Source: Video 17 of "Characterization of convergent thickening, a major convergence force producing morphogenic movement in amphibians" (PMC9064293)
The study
The authors cut pieces from Xenopus laevis gastrulae and film, measure and mechanically test them to learn how the ring of tissue around the blastopore behaves. The involuting marginal zone (IMZ, deep cells mostly future mesoderm) normally rolls inside; the non-involuting marginal zone (NIMZ, ectoderm) lies next to it on the animal side and stays outside.

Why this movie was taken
To see at high resolution how the two deep tissues behave side by side without their covering epithelium ("naked" in the printed label). It is a ventral explant of deep NIMZ (top) and deep IMZ (bottom); vegetal is toward the bottom. No treatment or fluorescent marker is mentioned; the image is greyscale and shows cell outlines at the surface. The imaged surface is covered by a thin sheet of agarose under cover glass. 20X dipping lens, single panel, 1.5 min per frame, 250 frames, stages 10.25 to 14 (about 1 to 7.25 h after gastrulation onset). A clock is printed in the frames. Scale bar 100 µm.

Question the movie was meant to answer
How do the deep IMZ and deep NIMZ cells move, and does the arrangement of the two tissues change over time?

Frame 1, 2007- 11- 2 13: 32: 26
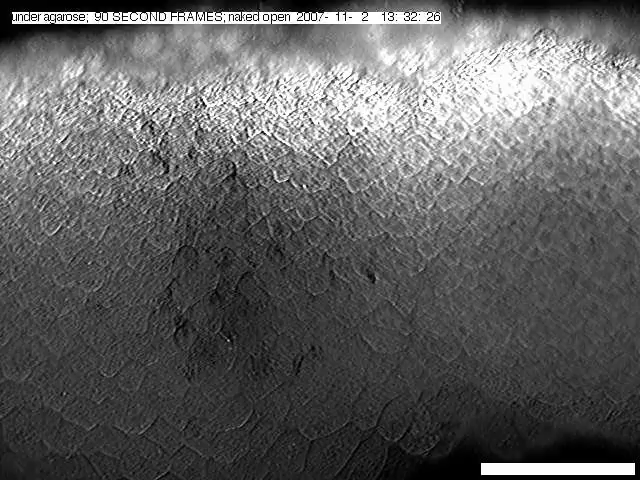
The ventral marginal zone has been reduced here to two sheets of deep cells, still joined edge to edge. Deep NIMZ, future ectoderm, lies animally, and deep IMZ, mostly future mesoderm, lies vegetally. In the intact gastrula the IMZ rolls inside over the blastopore lip while the NIMZ spreads outside to replace it. From other work, ventral IMZ mainly converges and thickens, whereas deep NIMZ thins and spreads as its cells intercalate between layers. With the epithelium gone and no vegetal endoderm or blastocoel roof to pull or push, any movement should come largely from the deep cells' own adhesion, cortical tension and motility. The agarose holds the explant flat, so it may restrain rounding up or rolling.

At the start, the two tissues form one continuous, closely packed sheet. Cells grade from roughly 15–20 µm near the animal side to about 30 µm or more vegetally, as expected from the yolk and cleavage gradient, and I see no gap, fold or sharp boundary between IMZ and NIMZ. Contacts are mostly tight, with a few dark crevices mid-explant, perhaps left by peeling off the epithelium. A single frame cannot show motility; whether the cells mix, stay apart or shift in area is what to watch.

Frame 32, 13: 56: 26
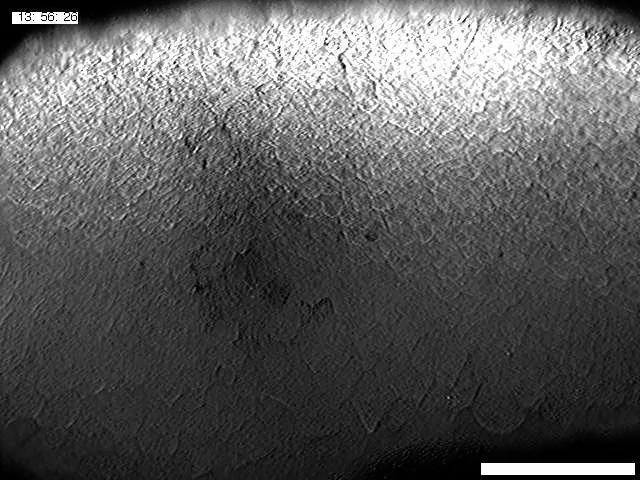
The IMZ is sliding toward the NIMZ while the whole sheet narrows from both flanks. In 24 minutes mid-explant IMZ cells travel about 25–40 µm animally, whereas NIMZ cells shift about 5–10 µm vegetally, so the surface between them has shortened by roughly a third. Cells on one flank move 25–40 µm inward and those on the other about 8–14 µm. The difference may include sideways drift, but the narrowing does not.

This fits early convergence and thickening: in the IMZ, motile deep cells maximise their mutual contact, pack inward and deepen the tissue (PMC5896886). Depth is not visible, so thickening is inferred. The vegetal margin retreats far less than the cells beside it, so some IMZ surface has probably stretched or come round the cut edge; edge curling or healing could contribute. The NIMZ narrows sideways but seems to lengthen slightly as its animal rim comes into focus, perhaps by flattening against the agarose.

A slit among the upper NIMZ cells narrows while another opens nearer the animal edge, so contacts are still being remodelled. IMZ outlines have become fainter, through flatter contacts or changed focus. I see no clear mixing or separation.

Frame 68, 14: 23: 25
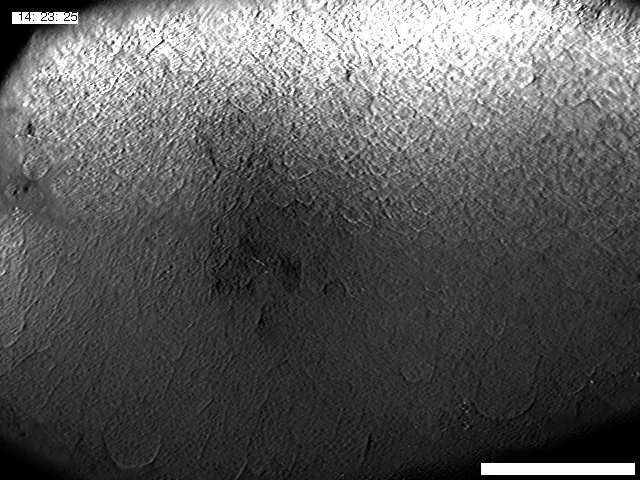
The explant keeps drawing together from both flanks, and its two tissues now show a first hint of rounding as separate units. One lateral margin has moved further inward, revealing a notch where the small-celled NIMZ appears to meet the larger-celled IMZ; cells toward the other flank have also moved 15–20 µm inward. A shallow groove runs inward from the notch, and the IMZ bulges on its vegetal side. This would fit two cohesive tissues each minimising its own free surface while staying attached, so that their margins meet at an indentation. The notch may have formed earlier out of view, and a cutting nick or edge fold could look similar.

Mid-explant crevices move animally by about 10 µm, and IMZ cells vegetal to them by nearly 20 µm or more, while a slit in the NIMZ shifts slightly vegetally. The animal-vegetal surface is therefore still shortening, more slowly than before. A V-shaped crevice shrinks, probably as neighbouring cells re-establish contact. Large IMZ cells near the vegetal margin show broad, rounded edges. Farther inward the groove fades; the tissues remain continuous, with no clear mixing or NIMZ spreading.

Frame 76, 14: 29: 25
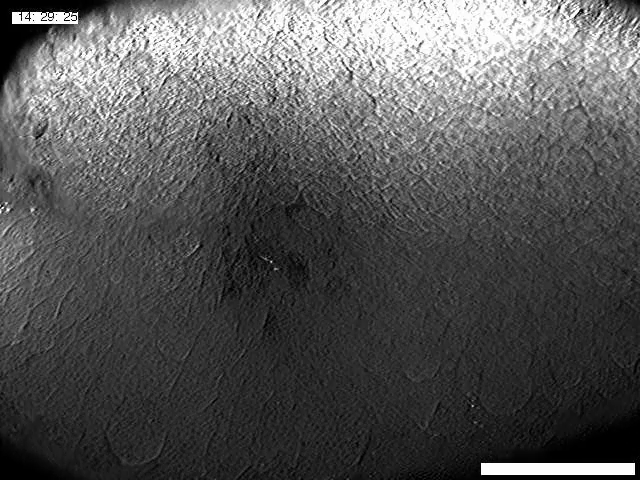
The explant is still contracting from its lateral side, and the indentation between NIMZ and IMZ is becoming better defined. A pit in the lateral NIMZ moves inward by roughly 7 µm in 6 minutes, about 1 µm/min, while the mid-explant crevices shift only about 4–5 µm the same way. The tissue between them is therefore shortening as well as being carried along.

In the notch, a rounded cell clear at the start becomes progressively shadowed and is lost from the surface. It was probably drawn into the deepening groove, though it could have detached or left focus. The groove curves around the vegetal edge of the finer-celled NIMZ, supporting the idea that each tissue rounds up while staying attached; edge curling remains possible.

Contacts turn over within minutes: a slit in the NIMZ lengthens, then largely closes, while a crevice farther inward opens, suggesting that cells are exchanging or re-forming adhesions under tension. There is still no clear cell mixing or NIMZ spreading.

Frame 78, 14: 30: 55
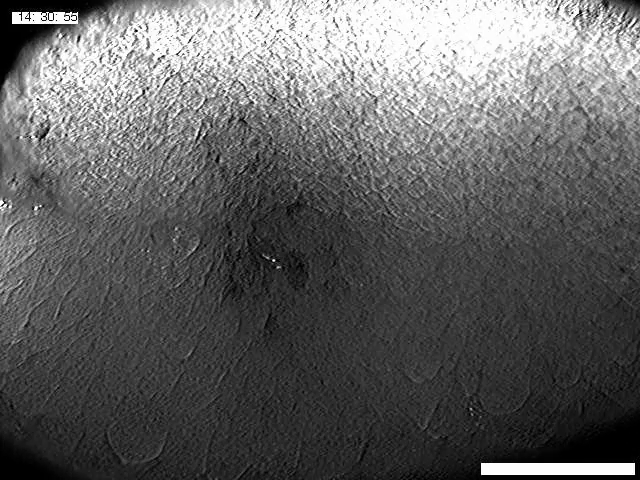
The explant goes on contracting even across this single 1.5-minute step, with NIMZ and IMZ still one sheet and the lateral notch between them in place. The lateral NIMZ pit moves about 2 µm inward, slightly faster than the earlier rate of roughly 1 µm/min. NIMZ cells toward the opposite flank move up to about 1 µm the other way, so the tissue between is being shortened rather than carried along. One step is a noisy sample, but its pattern is the same as before.

Some NIMZ crevices on the side away from the notch become faint, while an arched one keeps its shape and shifts only about 2 µm. The fading may mean that neighbouring cells are closing gaps and renewing adhesions, as deep cells can within minutes. However, contrast changes across the whole area, so a slight change in surface tilt or focus could equally hide these gaps. The broad, rounded edges of large IMZ cells near the vegetal margin hold their positions, so contraction is not even across the explant. I see no mixing, separation or NIMZ spreading.

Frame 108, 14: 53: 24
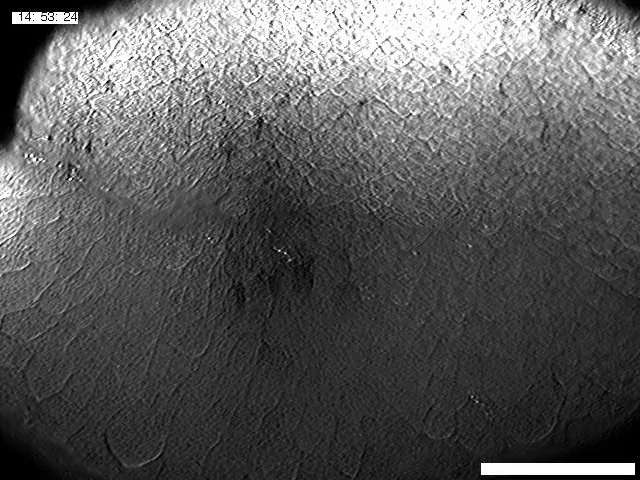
The explant keeps contracting from both flanks, now folding between its two tissues. The lateral NIMZ pit travels about 30 µm inward in 22 minutes, mostly in the first half, and NIMZ cells toward the opposite flank move about 12–16 µm inward to meet it. The mid-explant crevice shifts only about 8–9 µm, so the tissue between has shortened. Narrowing is strongest in the NIMZ and weakest in the vegetal IMZ, and the IMZ's earlier animalward slide has nearly stopped at the midline.

The groove now runs further inward from the notch as a smooth, unfocused band between fine-celled NIMZ and broad-celled IMZ. Beside the notch, the IMZ bulges animally and bright granules there move about 20 µm toward the NIMZ pit, whereas a large rounded vegetal IMZ cell barely moves. NIMZ cells nearest the seam may be sinking into the groove, or the IMZ may be pressing against them. Two cohesive tissues rounding separately remains my favoured explanation, with edge curling possible.

A round cell on the IMZ side of the groove becomes irregular, then disappears from the surface; whether it sank, flattened or detached is unclear. I see no obvious cell mixing across the seam.

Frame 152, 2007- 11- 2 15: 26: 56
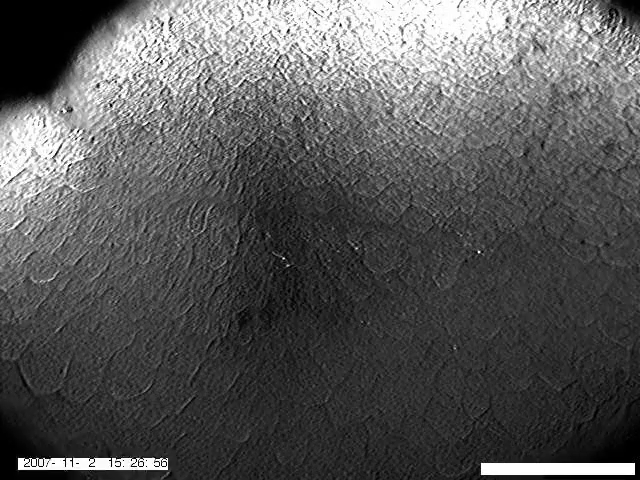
The midline IMZ now reverses and lengthens vegetally, while the lateral IMZ pushes animally against a retreating NIMZ. Over 33 minutes the notch moves roughly 25–30 µm both inward and animally. Midline and vegetal IMZ cells instead travel about 17–26 µm vegetally, away from a mid-explant crevice that hardly moves. The IMZ surface between has therefore stretched, rearranged or gained cells from below; rounding over the vegetal edge could also draw it that way. The vegetal IMZ has almost stopped narrowing, whereas the NIMZ keeps narrowing from both flanks.

Granules at the lateral IMZ margin advance with the bulge before vanishing near the seam. The inner groove loses its smooth, unfocused band, and cell outlines gradually appear across it, although the notch persists. Deep cells have probably risen into the furrow or re-established adhesion across it, which weakens my earlier picture of steadily separate rounding. IMZ cells sliding over the NIMZ edge, or slight flattening under agarose, could also hide the furrow.

IMZ outlines near the lateral seam look elongated and oblique, consistent with shear between the two opposite flows or active crawling. The tissues still meet as fine-celled and broad-celled territories, with no obvious mixing and no NIMZ spreading.

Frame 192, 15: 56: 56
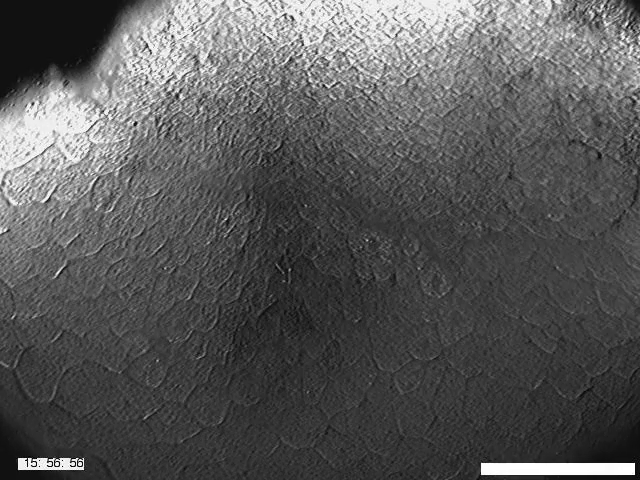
The IMZ keeps flowing in two directions: lateral cells move inward along the seam, while midline cells move vegetally and lengthen the IMZ. Over 30 minutes the notch moves about 15–20 µm inward and only a few µm animally, and a small pit beside the seam travels inward at roughly 1 µm/min. Midline IMZ cells travel about 25–30 µm vegetally and mid-explant granules about 11 µm, so the tissue between them is extending. The vegetal IMZ no longer narrows, while the NIMZ narrows from both flanks faster than in any earlier interval. One IMZ cell protrudes at the margin without detaching.

Many IMZ outlines change from narrow and oblique to broad and scalloped, especially near the seam. Deep cells may be flattening or crawling over neighbours with broad protrusions; better focus could contribute. This makes lasting shear deformation a less complete explanation for their earlier shape.

Granular, rounded cells appear mid-explant, perhaps rising to the surface or rounding for division, though I see no completed division. On the side away from the notch, an oval contour about 80 µm wide encloses several cells; a local bulge or fold is possible. The fine-celled NIMZ still neither spreads nor clearly mixes with the IMZ.

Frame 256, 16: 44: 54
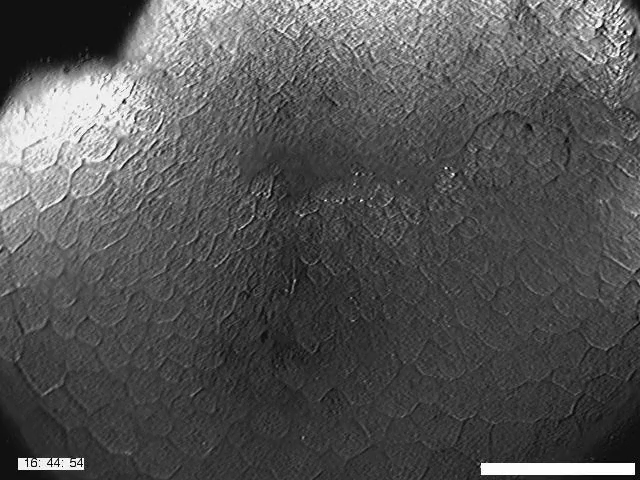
The IMZ surface is spreading both ways along its midline, gaining ground animally over a withdrawing NIMZ and still moving vegetally at its other end. The lateral notch advances about 20 µm both animally and inward over 48 minutes, so its animalward slowing did not last. Broad IMZ cells beside it travel together and keep most of their neighbours, as expected of a cohesive, crawling or contracting sheet.

Mid-explant, granular rounded cells lie roughly 25–30 µm further animally and now form an arced front beneath a smooth, dark furrow. A crevice vegetal to them scarcely moves, while IMZ cells further vegetal shift another 20–25 µm vegetally. The IMZ has therefore stretched or gained cells from below on both sides of the crevice. It may be overriding the NIMZ, or the NIMZ may be sinking at the seam; depth is unresolved.

The oval group of cells moves inward and animally and shrinks from about 80 to 70 µm wide, probably a local cluster rounding up under tension. Cells on that flank move 25–35 µm inward, continuing the two-sided narrowing, and the opposite margin begins to draw into view. I see no NIMZ spreading or obvious mixing.

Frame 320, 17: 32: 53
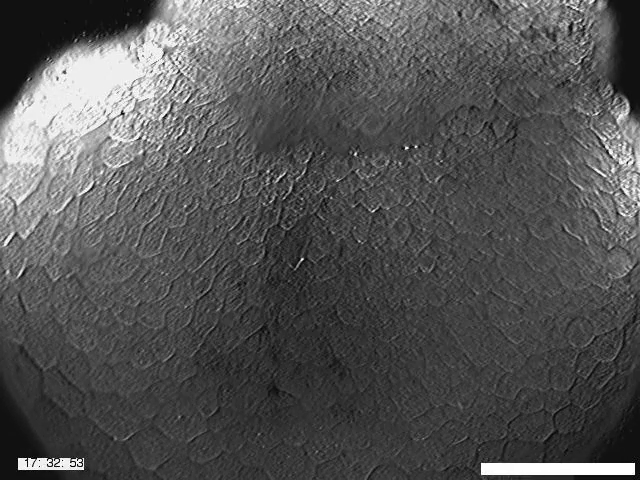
The IMZ is now closing over its seam with the NIMZ from both sides. Its mid-explant front of granular, rounded cells advances roughly 30 µm animally, most of it before about 17:24. The furrow ahead now ends vegetally in a crisp edge, and the oval cell cluster loses most of its vegetal part there, so it is being overridden or sinking. The lateral notch moves about 25 µm animally and nearly as far inward, and a matching notch appears on the opposite side, leaving the NIMZ narrower than the bulging IMZ.

A slit behind the front moves only about 15 µm, and vegetal IMZ cells toward the second notch still move about 15–25 µm the other way. The IMZ surface is thus still lengthening by stretching, cell rearrangement or addition from below, though at the midline this slows toward the end. In other frog work, mesoderm explants have only slightly lower surface tension than ectoderm but are softer and more fluid, with lower cortical tension (PMC7815211). That would favour partial envelopment only weakly; active crawling is at least as plausible.

From about 17:16 a smooth patch persists between lateral IMZ cells, either an opened contact or a thin protrusion. Cohesion there may be locally imperfect, but I see no mixing across the seam.

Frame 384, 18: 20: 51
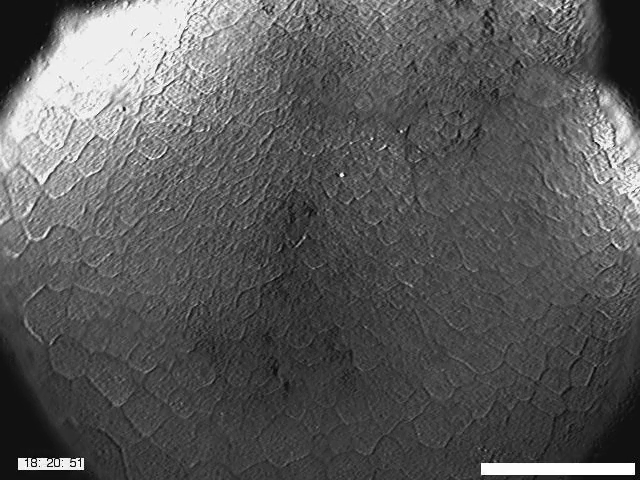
The IMZ keeps advancing over its seam with the NIMZ, and the furrow between them is progressively disappearing. From about 17:47 its crisp edge fades first on the side of the first notch, until broad IMZ-like cells run continuously toward the animal side. A dim remnant persists mid-explant. The notch itself has left view as the lateral IMZ pushed animally.

The midline IMZ has stopped moving vegetally and now travels animally by about 15–22 µm, against about 7 µm for the NIMZ ahead of it, so the two still converge. The granular front shifts only about 5–10 µm while a slit behind it moves about 15 µm, so the IMZ surface between them has stopped lengthening. Partial envelopment of the NIMZ would explain the vanishing furrow, but furrow cells rising to the surface or a focus change could contribute.

Lateral IMZ cells carry the smooth patch about 15–20 µm inward and animally, then close it between about 18:04 and 18:20; neighbours probably renewed adhesion. Near the remnant a rounded cluster, probably the earlier oval group, is clearly outlined again, so it was not simply overridden. I see no NIMZ spreading, and can no longer place the boundary well enough to exclude mixing.

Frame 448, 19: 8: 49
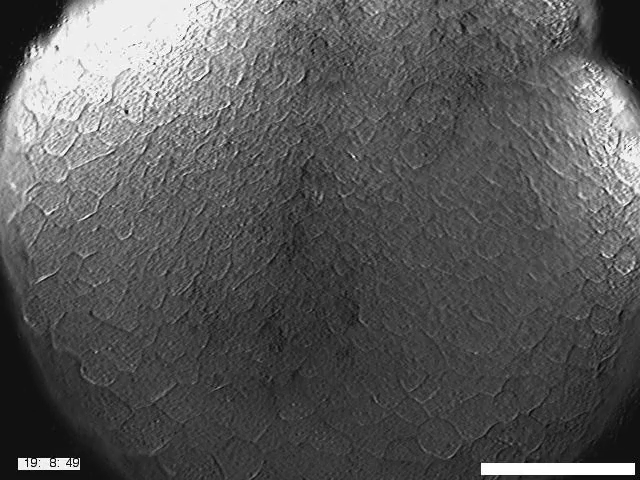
The IMZ keeps advancing over the NIMZ, now more as a coherent sheet than through a leading front. Mid-explant slits and pits move animally together by about 15–25 µm, mostly after about 18:36, while the notch on the opposite side moves about 14 µm the same way. Some of this is probably shared movement of the whole explant, so the gain over the NIMZ is smaller than these distances suggest.

Next to that notch the IMZ dome enlarges, and the small, creviced cells of the oval cluster give way to smoother, broader contours. They may be spreading, renewing contacts or becoming covered. Little of the mid-explant furrow remains, as expected if IMZ covers the seam there, though shallower relief would look similar; beside the notch a dark border still separates the cluster from the IMZ.

IMZ outlines slant toward the midline on both flanks, consistent with convergent flow. One lateral IMZ cell, sharply round at about 19:00, cleaves into two adjoining daughters between about 19:02 and 19:05, and both stay side by side in the sheet. Deep IMZ cells can therefore divide during these movements without breaking the tissue's cohesion. I see no NIMZ spreading, and mixing cannot be judged.

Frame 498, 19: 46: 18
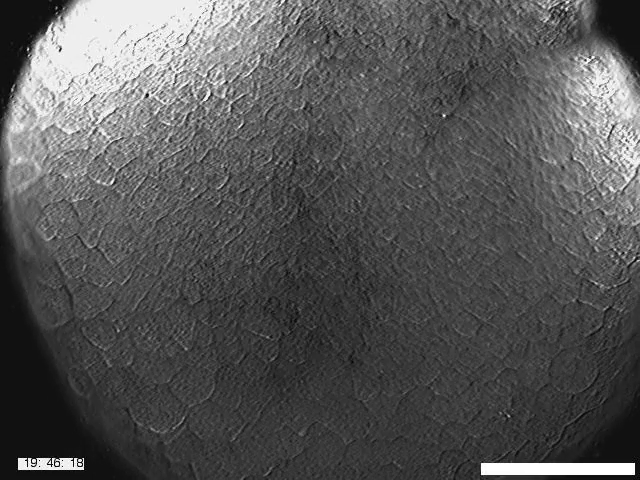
The IMZ is still closing over the NIMZ, and a seam persists beside the opposite notch. A furrow running inward from this notch sharpens again between about 19:14 and 19:32, bordering what is probably the remnant of the oval cluster. The cluster then shrinks to indistinct contours as its vegetal edge retreats animally by roughly 20 µm, twice the notch's shift of about 9 µm. Smooth, arched IMZ outlines now occupy its former place, which fits overriding or sinking of the last exposed cells; a changing surface tilt could contribute.

Lateral IMZ outlines remain slanted toward the seam, and the margin on the far side draws in by another 5–10 µm, so the tissue is probably still converging under cohesive tension and crawling. Several large IMZ cells look sharply round around 19:26–19:32, perhaps preparing to divide, but unlike the earlier dividing cell these show no resolved cleavage. NIMZ spreading is not visible, and mixing beneath the surface cannot be judged.

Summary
Two deep tissues, still joined edge to edge, behaved as cohesive sheets whose shape changes probably came from their own adhesion, cortical tension and crawling. At 13:32 they formed one continuous layer filling the field, with cells grading from small animally to large vegetally. By 13:56 the IMZ had slid 25–40 µm toward the NIMZ while both flanks moved inward, and by 14:23–14:29 a notch and shallow groove marked where fine-celled NIMZ met broad-celled IMZ. From about 14:53 the flow split: lateral IMZ pushed inward and animally against a retreating NIMZ, while midline IMZ moved vegetally, lengthening the IMZ until about 17:25. Between 15:57 and 17:33 a mid-explant front of rounded cells advanced against a furrow, and notches on both flanks left the visible NIMZ narrower than the bulging IMZ. The whole midline IMZ then moved animally. The furrow faded after 17:47 but persisted beside the second notch to 19:46, when the IMZ formed a large rounded dome. Convergence is visible; thickening is inferred, because depth is not. Partial envelopment of the NIMZ is my favoured reading, and a companion ventral explant filmed whole shows IMZ engulfing NIMZ; sinking or edge curling remain possible here.

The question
The movie answers this partly. Deep IMZ cells move inward and animally at the flanks, largely with their neighbours; at the midline they go animally first, vegetally from about 14:53 to 17:25, then animally again. The NIMZ surface narrows from both sides, by about 4–7% every 10 minutes until 18:20 and about 3% later, and never visibly spreads sideways; the vegetal IMZ stops narrowing by about 15:27. The arrangement does change: one continuous sheet (13:32) becomes two tissues meeting at a notch and groove (14:29), then a bulging IMZ pressing on a retreating NIMZ (15:27, 17:33), then an IMZ dome covering most of the view (19:46). I saw no obvious mixing while the boundary could be traced, roughly until 17:47. Whether IMZ overrides NIMZ or NIMZ sinks at the seam is unresolved, since only the surface is seen, tissue identity rests on cell size and position, and some movement is whole-explant drift.

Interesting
1. The tissues indent at their seam and the IMZ bulges around a narrowing NIMZ. Different surface tensions could drive this, but mesoderm explants measured elsewhere have only slightly lower tension than ectoderm, while being softer and more fluid (PMC7815211). Greater IMZ motility may matter as much. Shape change: confident; mechanism: low. Test by labelling each tissue, imaging in cross-section, measuring their surface tensions and lowering contractility or cadherin adhesion in one.

2. Lateral IMZ outlines are narrow and oblique at 15:27, broad and scalloped by 15:57, and slanted toward the midline later. Cells may alternate between passive shear and directed crawling with overlapping protrusions. Confidence: moderate for the shapes, low for the cause, as focus varies. Test with mosaic membrane and actin labels, and by laser-cutting neighbours.

3. From about 14:53 to 17:25 the midline IMZ surface lengthened along the animal-vegetal axis, by roughly 2–5% every 10 minutes in its vegetal part, although that part no longer narrowed. Convergence alone does not explain this; cells may have stretched, emerged from below or been drawn over the vegetal edge as the explant rounded. Confidence: high for the lengthening, low for the source. Test by tracking nuclei in three dimensions, which would also show how often IMZ cells divide; one lateral cell clearly did so at about 19:02–19:05.

